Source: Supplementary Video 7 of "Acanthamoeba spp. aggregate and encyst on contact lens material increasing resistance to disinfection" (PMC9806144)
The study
The authors place Acanthamoeba, a free-living amoeba that can infect the cornea, on different silicone hydrogel contact lenses without food and film how the cells behave. Acanthamoeba exists as a motile trophozoite or a resistant cyst; the authors call a cluster of more than four touching cells a spheroid, and spheroids may contain either form.

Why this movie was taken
To follow one spheroid after a change of lens material. It was formed on a comfilcon A lens for 24 hours, then moved to a lehfilcon A lens, where it is filmed. Single panel, greyscale transmitted-light time-lapse; no stain or fluorescent marker is mentioned or visible. The strain is not stated for this movie (ATCC 30461 is used in much of the study). No scale bar is visible. The clock at top left reads 00:00 in both the first and last frames, so it cannot be used for timing; the frame interval is not given.

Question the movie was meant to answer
What, if anything, happens to the spheroid and its cells after the move to the second lens material?

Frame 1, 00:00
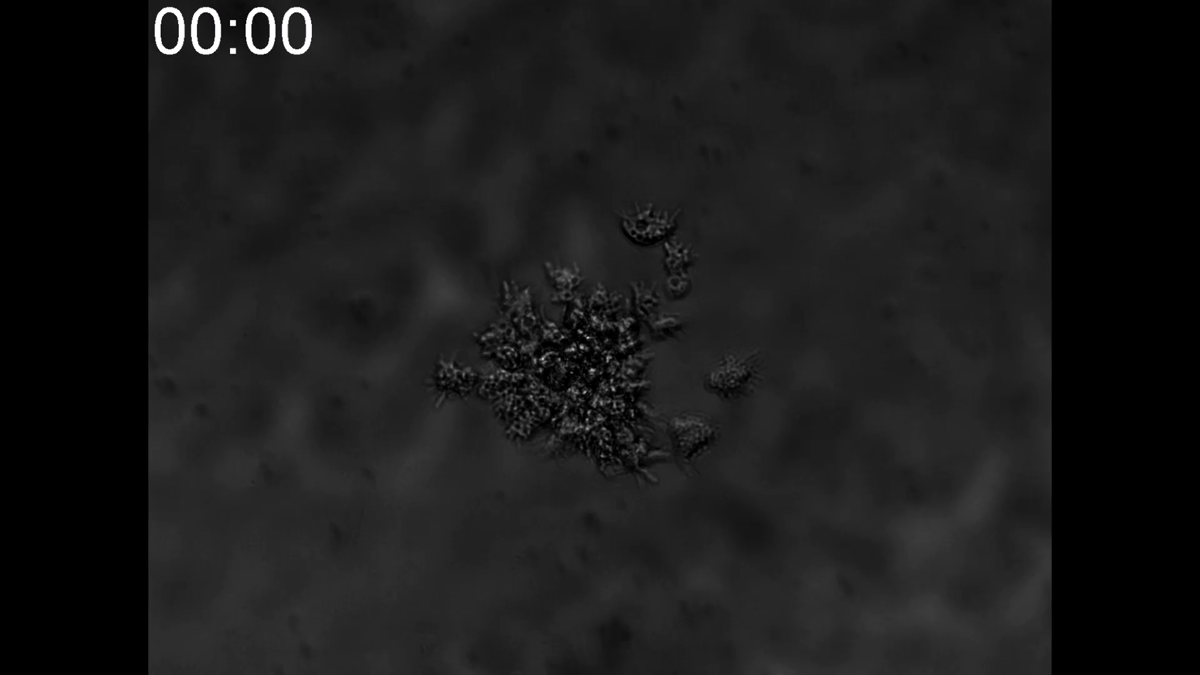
Acanthamoeba trophozoites are crawling here as a cluster and a few neighbours on a lehfilcon A lens. In this genus, actin polymerisation pushes out broad lamellipodia and the slender, spiny acanthopodia that grip surfaces and other cells, while a contractile vacuole expels water. Starved or stressed cells can round up and wall themselves in as cysts. Whether cells stay clustered depends on the balance between cell-cell adhesion, grip on the substrate and the pull of crawling. This spheroid formed during 24 hours on comfilcon A, so the transfer tests whether the cluster persists on a new surface, grows, encysts or lets its cells crawl away.

At the start the spheroid is intact, with many cells piled into a dense, highly refractile core. Its rim cells bristle with acanthopodia, so they are trophozoites; the core is too thick to tell whether it also holds cysts. One rim cell extends outward on the side away from most of the loose cells, still joined to the mass. Several spiny trophozoites lie just beyond the rim, one with a large round clearing that is probably its contractile vacuole. They may have left the cluster, be approaching it or never have joined; a single frame cannot say which.

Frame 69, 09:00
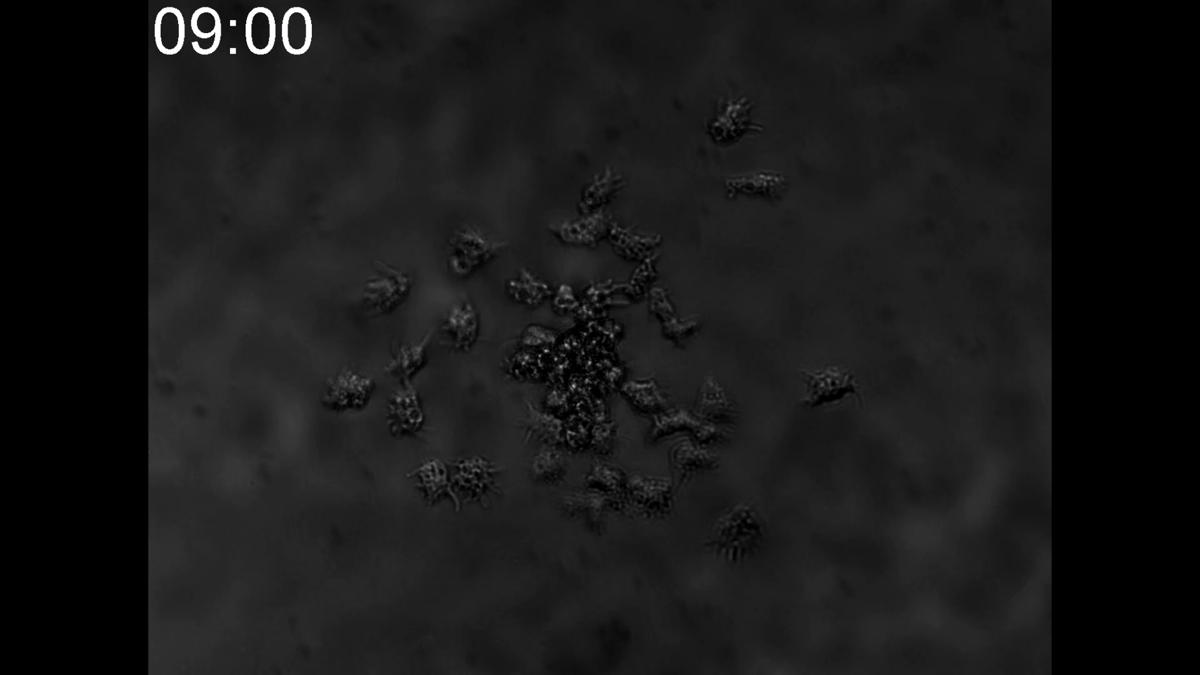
The spheroid is coming apart from its rim inward as its trophozoites crawl away. The extended rim cell and another on the adjacent flank separate first, both by 01:00. Neighbours between them then peel off, and by 09:00 cells are leaving on all sides, while the dense core has shrunk to a narrow remnant. Their outward spread in many directions argues for active crawling rather than drift, and the shrinking core argues against division as the main source of the loose cells. The cells that began outside also move farther away, so they were not joining.

Departing cells keep their acanthopodia and irregular, changing shapes, so these cells are not encysting; the core remains unreadable. Some stay in pairs or short chains, showing that contacts loosen unevenly. Probably actin-driven traction on lehfilcon A now outcompetes cell-cell adhesion, freeing rim cells first because they have fewer neighbours and open substrate ahead. Without a comfilcon A control, handling during transfer could also have weakened the cluster.

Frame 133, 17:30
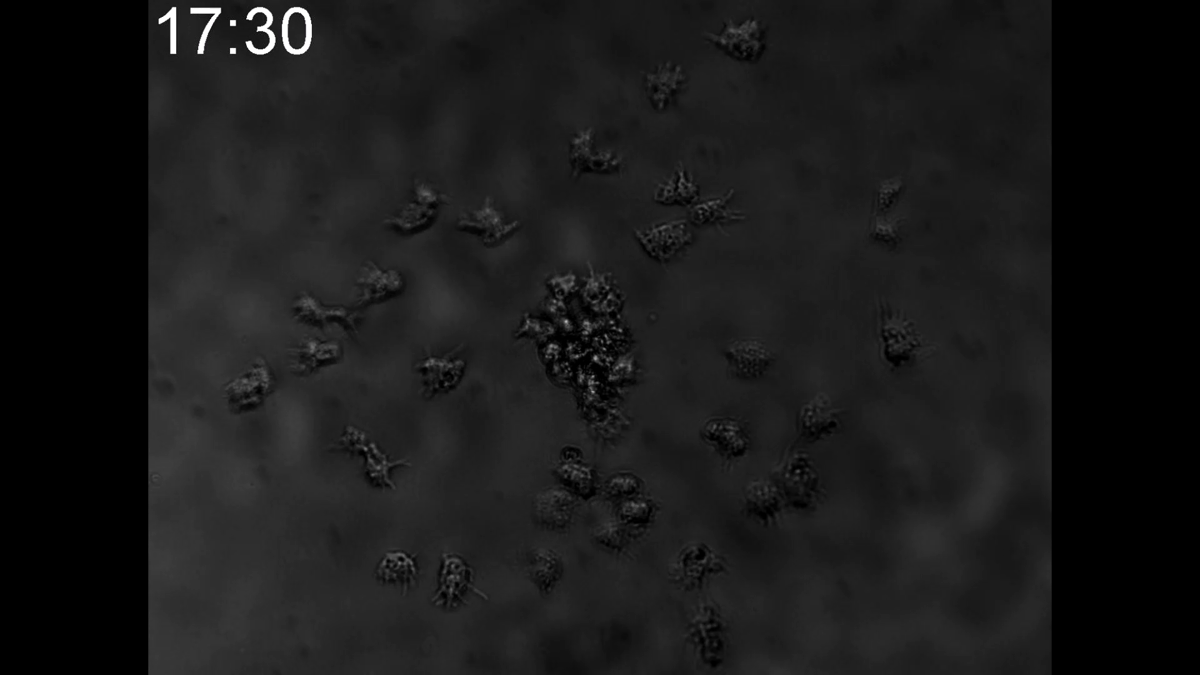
Dispersal continues, but it now comes mostly from freed trophozoites crawling farther apart, while the core sheds few cells. One rim cell stretches outward, reaches ahead with acanthopodia and is free by about 13:00. The core's tapered end then thins to a narrow link and breaks by 16:00, releasing about two touching trophozoites. A small, smooth, dark-rimmed sphere sits where the link parts and leaves with them, fixed to the rear of one cell; it could be a cyst, a dead cell or debris. Most chains loosen into singles, pairs and trios, and the side-by-side pair separates, but the cells near the broken tip stay loosely together, so contacts weaken unevenly.

The core's footprint shrinks little, yet its cell bodies become easier to tell apart, and some point outward with acanthopodia at the edge. The pile is probably thinning and rearranging as buried cells reach open substrate, with contacts on several sides slowing their exit. More cohesive cells, or cysts hidden inside, could also explain the delay. The free cells remain spiny and change shape, showing continued motility without visible encystment.

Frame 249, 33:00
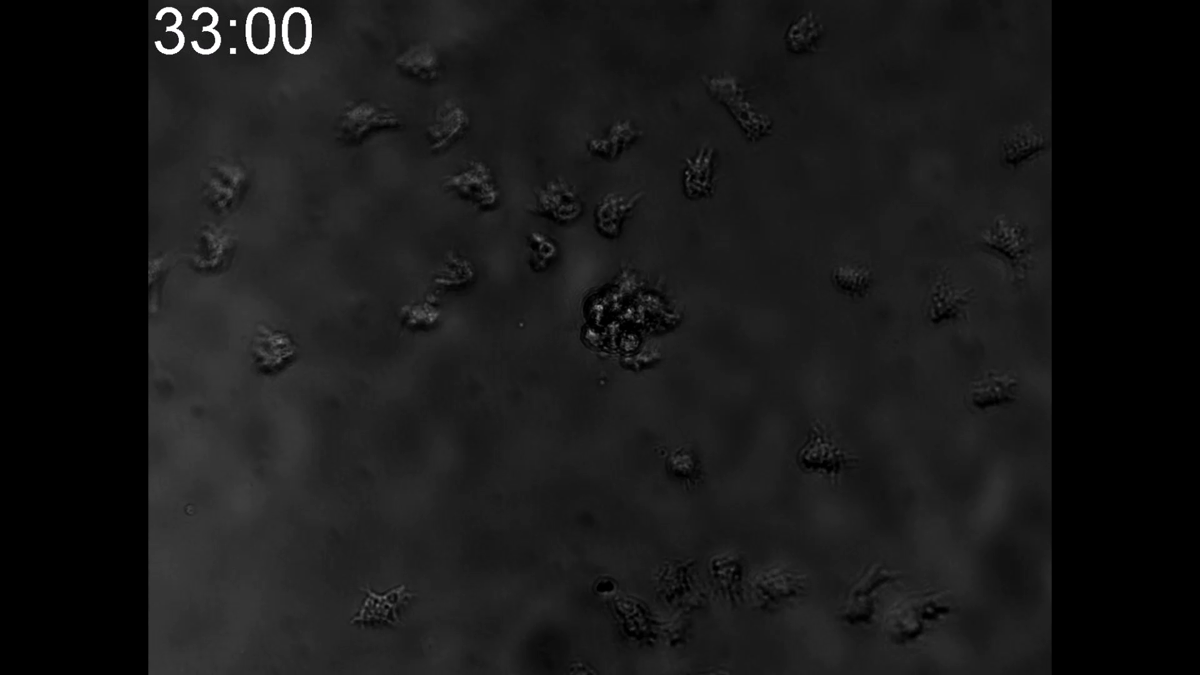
The core is unravelling again, mostly from the flank opposite the end that broke off earlier. Trophozoites there fan out with acanthopodia by 22:30; one stretches into a long bridge at 25:00, and a small group pulls clear around 30:00, then separates. The core's footprint falls to roughly half, so the earlier slow phase was a delay. Probably each exit exposes the next cells to open substrate, where traction can beat adhesion.

The remnant is now uneven, with smooth, rounded bodies along one edge and spiny cells on the other. The rounded ones could be cysts, encysting cells or tightly packed trophozoites; no double wall is resolved.

The group near the broken tip rearranges but still travels loosely together. One of its trophozoites tows the small dark sphere behind it for about three cell widths, so the sphere moves as adherent cargo rather than crawling itself, whether it is a cyst, a dead cell or debris. Free trophozoites elsewhere keep changing shape and spreading, some toward or beyond the field edge, without visible encystment.

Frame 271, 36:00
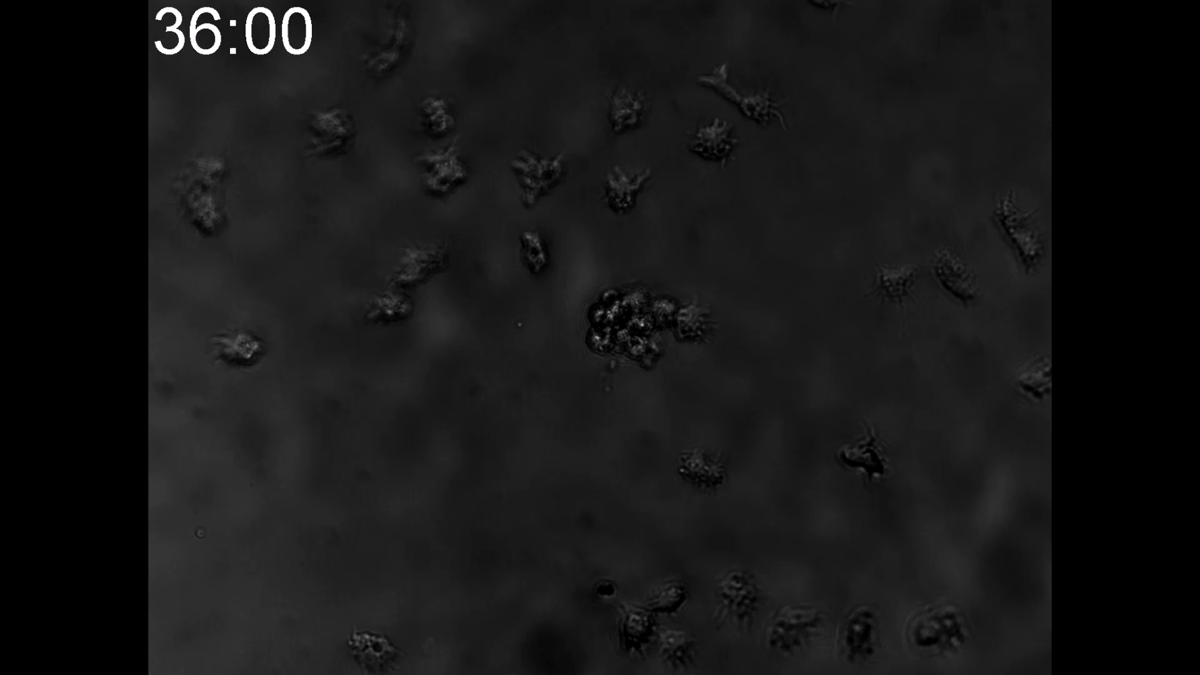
The remnant is sorting into two kinds of cell: a spiny trophozoite is working its way out, leaving mostly compact, rounded bodies. Acanthopodia along that edge become fewer, and after 34:30 one trophozoite bulges from a flank; by 36:00 it lies almost wholly outside, fringed with acanthopodia but still touching. The bodies left behind are mostly smooth, refractile and smaller than the spread trophozoites, so some could be cysts or encysting cells that stay because they cannot crawl. One of them warns against reading roundness that way. A small body at the lower edge starts as a grainy lobe, rounds up smoothly by 34:30 and projects raggedly again by 36:00. It is probably a trophozoite whose cortex contracts and relaxes. No double wall is resolved in the others, and tight packing alone could round them.

The travelling group loosens further: its leading cells become spaced singles, while three stay together. The dark sphere has stopped moving, and only a thin strand joins it to the trophozoite that towed it. Elsewhere two trophozoites come into contact and another pair crawls along together, so dispersing cells still meet, but they do not build a new spheroid.

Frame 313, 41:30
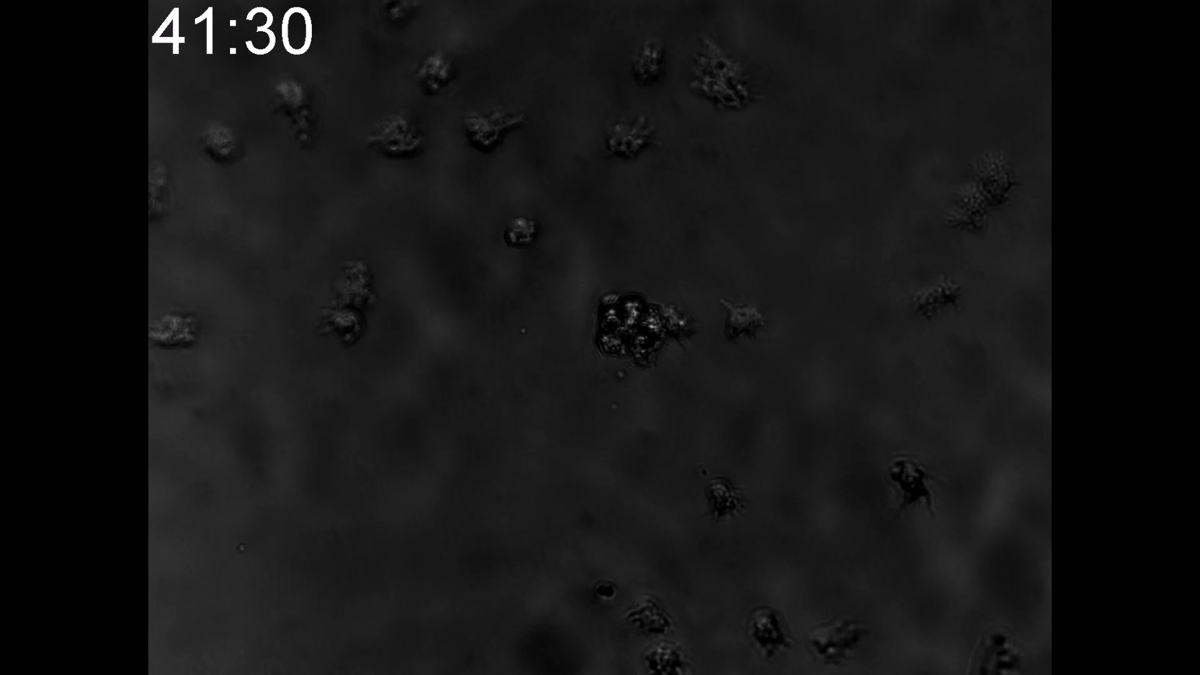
The remnant is still releasing trophozoites, so at least part of it was motile cells waiting to leave. The trophozoite on its flank thins its connection to a strand around 39:00, is free by 40:00 and crawls off slowly. The body behind it, which looked fairly smooth at 36:00, now projects from the same side with acanthopodia, so it was probably a packed trophozoite. The lower-edge body also shows fine projections around 37:00, then tucks in as a rounded lobe. The others remain a compact, smooth, highly refractile knot with no visible spines and could still be cysts or encysting cells.

One free cell near the remnant changes from elongated to compact and nearly round by about 39:00 and stays so through 41:30. This could be a pause or early encystment; no wall is visible.

The trophozoite that towed the dark sphere crawls on without it by 37:30, leaving it in place. Elsewhere contacts remain reversible: one pair parts and rejoins, another separates, and two new pairs form, one pressed too closely to resolve the cells' boundary. Adhesion therefore persists, but crawling still prevents these meetings from building a spheroid.

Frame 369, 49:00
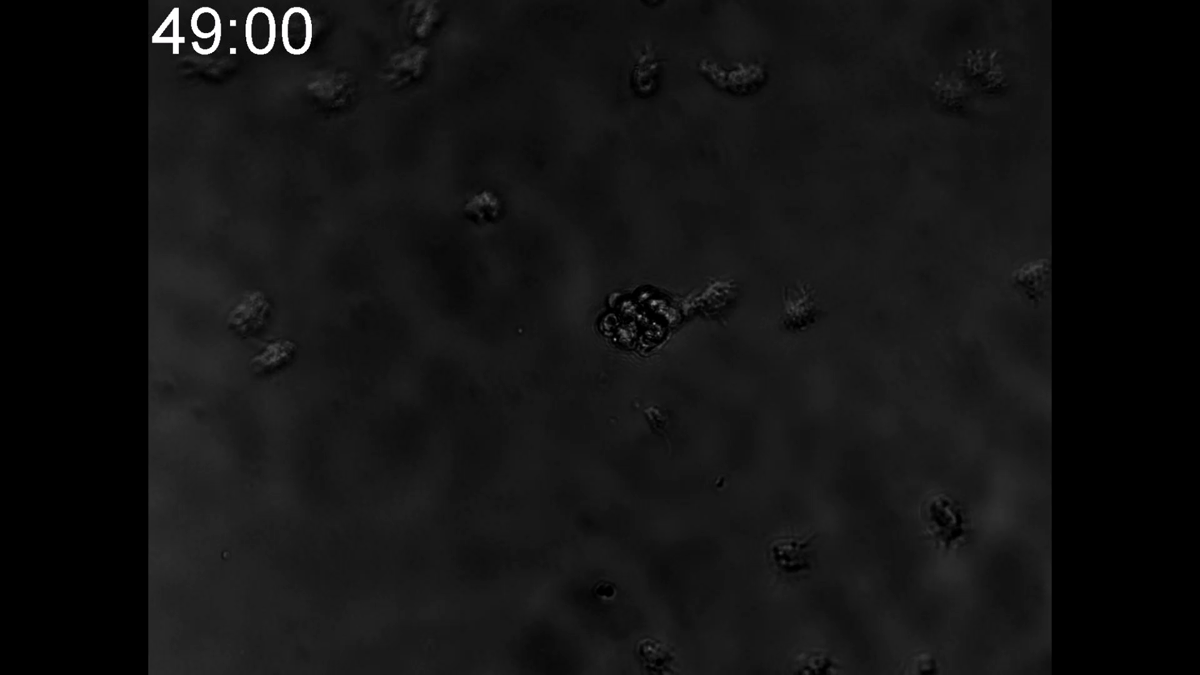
The remnant keeps releasing motile cells while its spineless centre stays together. The lower-edge body that had repeatedly rounded and spread pushes out acanthopodia at 42:30, separates by about 44:30–45:00 and crawls away, which confirms it as a trophozoite. It is unusually small. The flank trophozoite draws back toward the knot by about 46:30, then extends again and by 49:00 is held only by a narrow neck, as if traction and adhesion were nearly balanced. The other bodies remain a smooth, refractile rosette of similar rounded units, which still suits cysts or encysting cells, though no double wall is resolved.

The free cell that had rounded up elongates by 44:00, moves off and becomes irregular, so it was pausing rather than encysting. The tightly pressed pair resolves into separate cells by 44:00; separation is likeliest, but division cannot be excluded because their boundary was hidden. Another pair parts, yet keeps crawling close together, so weak contacts persist without rebuilding a spheroid.

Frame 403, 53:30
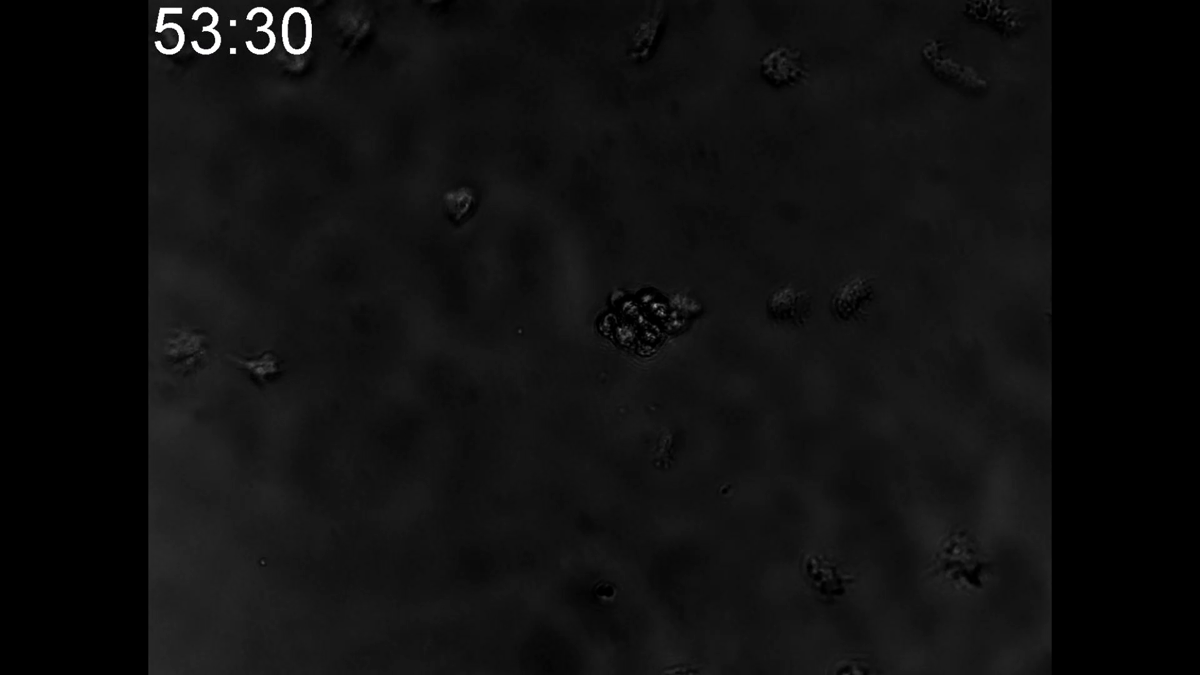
The remnant releases another trophozoite from its flank, and a further cell seems to be starting out behind it. The narrow neck still holds at 49:30 but has parted by 50:30, so traction finally beat adhesion in that near-balanced cell. It crawls outward with acanthopodia extended and closes some of the gap to the cell that left the same flank earlier, without touching it. That could be a shared route or chance; chemical following cannot be inferred from this.

The flank it left stays pointed, and by 53:30 a grainy, less refractile lobe projects there, probably the next trophozoite loosening its grip. The rest of the rosette barely changes and shows no clear spines. Its persistence still fits cysts or encysting cells, but this flank has repeatedly yielded motile cells, so packed trophozoites remain possible.

The unusually small cell keeps crawling away, showing that it is viable. Two trophozoites on the far side stay near each other, one reaching toward its neighbour with a slender process.

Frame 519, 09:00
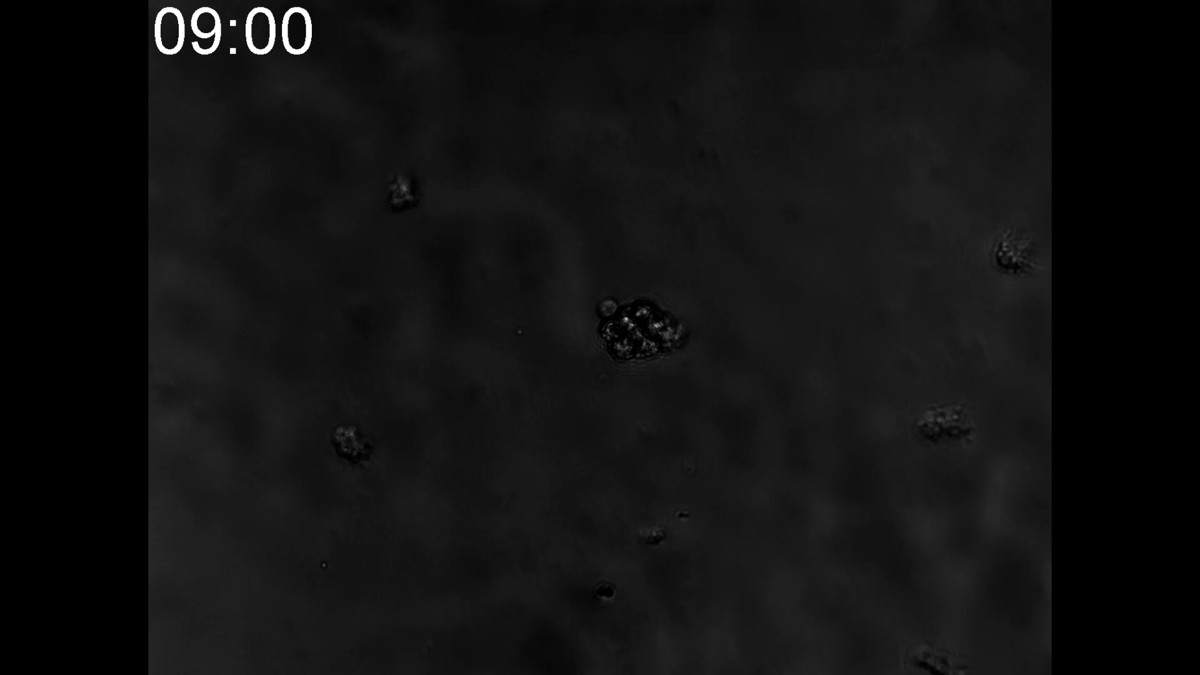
The remnant holds on to its next candidate trophozoite, so adhesion wins this round. The grainy flank lobe still projects at 56:00, shifts along the edge by 58:30 and reaches farthest at about 00:30, now past the clock's rollover, with slender processes at its tip. It then shortens from about 01:30 and is drawn in by 04:00, leaving a compact cluster at 09:00. I expected an exit, but no cell clearly leaves. Repeated extension suggests that this cell is still motile.

On the opposite side, a smooth, spineless sphere stands out from the edge from about 57:00. It could be a cyst or encysting cell pushed outward by rearrangement, or a rounded trophozoite; no double wall is resolved.

The two trophozoites from the flank come close at 56:00, then part. One stretches long by 01:00, compacts again and turns onto a different route, which weakens the idea of following. Free cells grow sparser as several crawl out of the field, while the remaining ones keep moving and changing shape, without rejoining the remnant.

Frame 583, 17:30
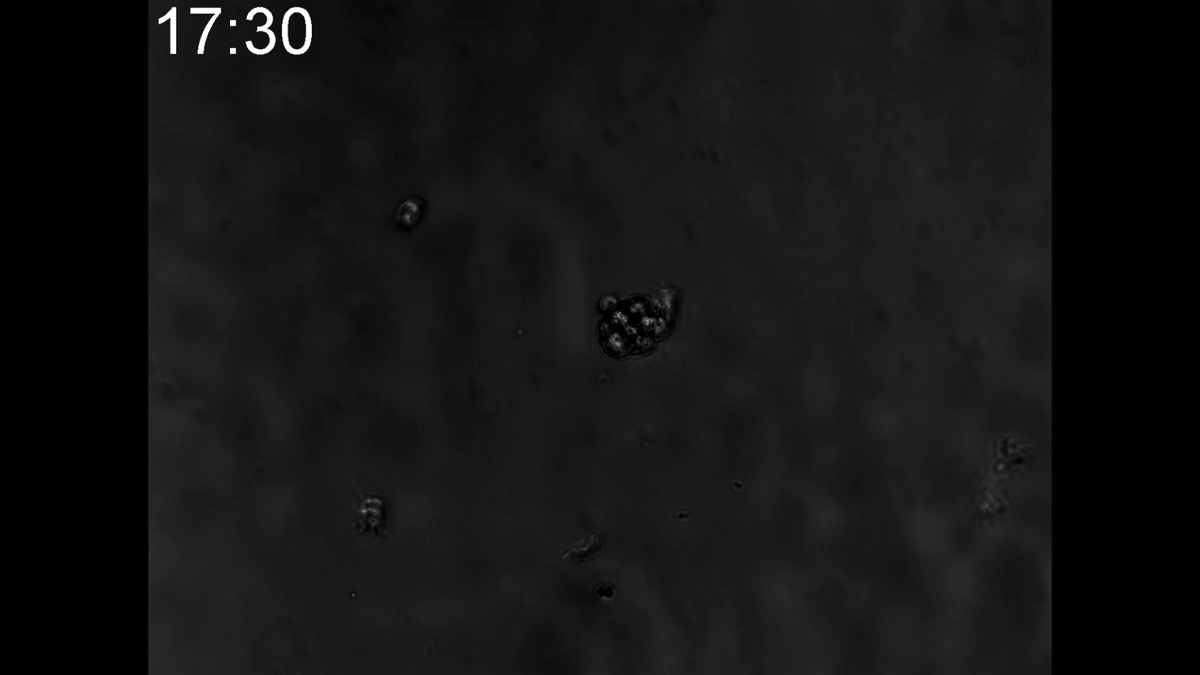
The remnant is in a tug-of-war over one trophozoite, which strains outward but cannot break free. The flank cell reappears by 10:00 and reaches out twice, at about 13:00 and, as a slender process, at about 15:00, confirming that it is motile. It then shortens and swings along the edge, and by 17:30 it points in a new direction, still attached. Probably its grip on the lens is too weak, or its hold on its neighbours too strong, for traction to win. Behind it, the other bodies now read as separate, smooth, rounded units without visible spines, which favours cysts or encysting cells. No double wall is resolved, and the attached sphere is unchanged.

One free trophozoite turns into a smooth, compact oval from 14:30. This may be early encystment, but a similar cell earlier resumed crawling. Another stretches repeatedly into two lobes joined by a faint link by 17:30. Extreme extension, division or an unresolved pair are all possible. The small cell and a spiny trophozoite keep crawling, while two others leave the field.

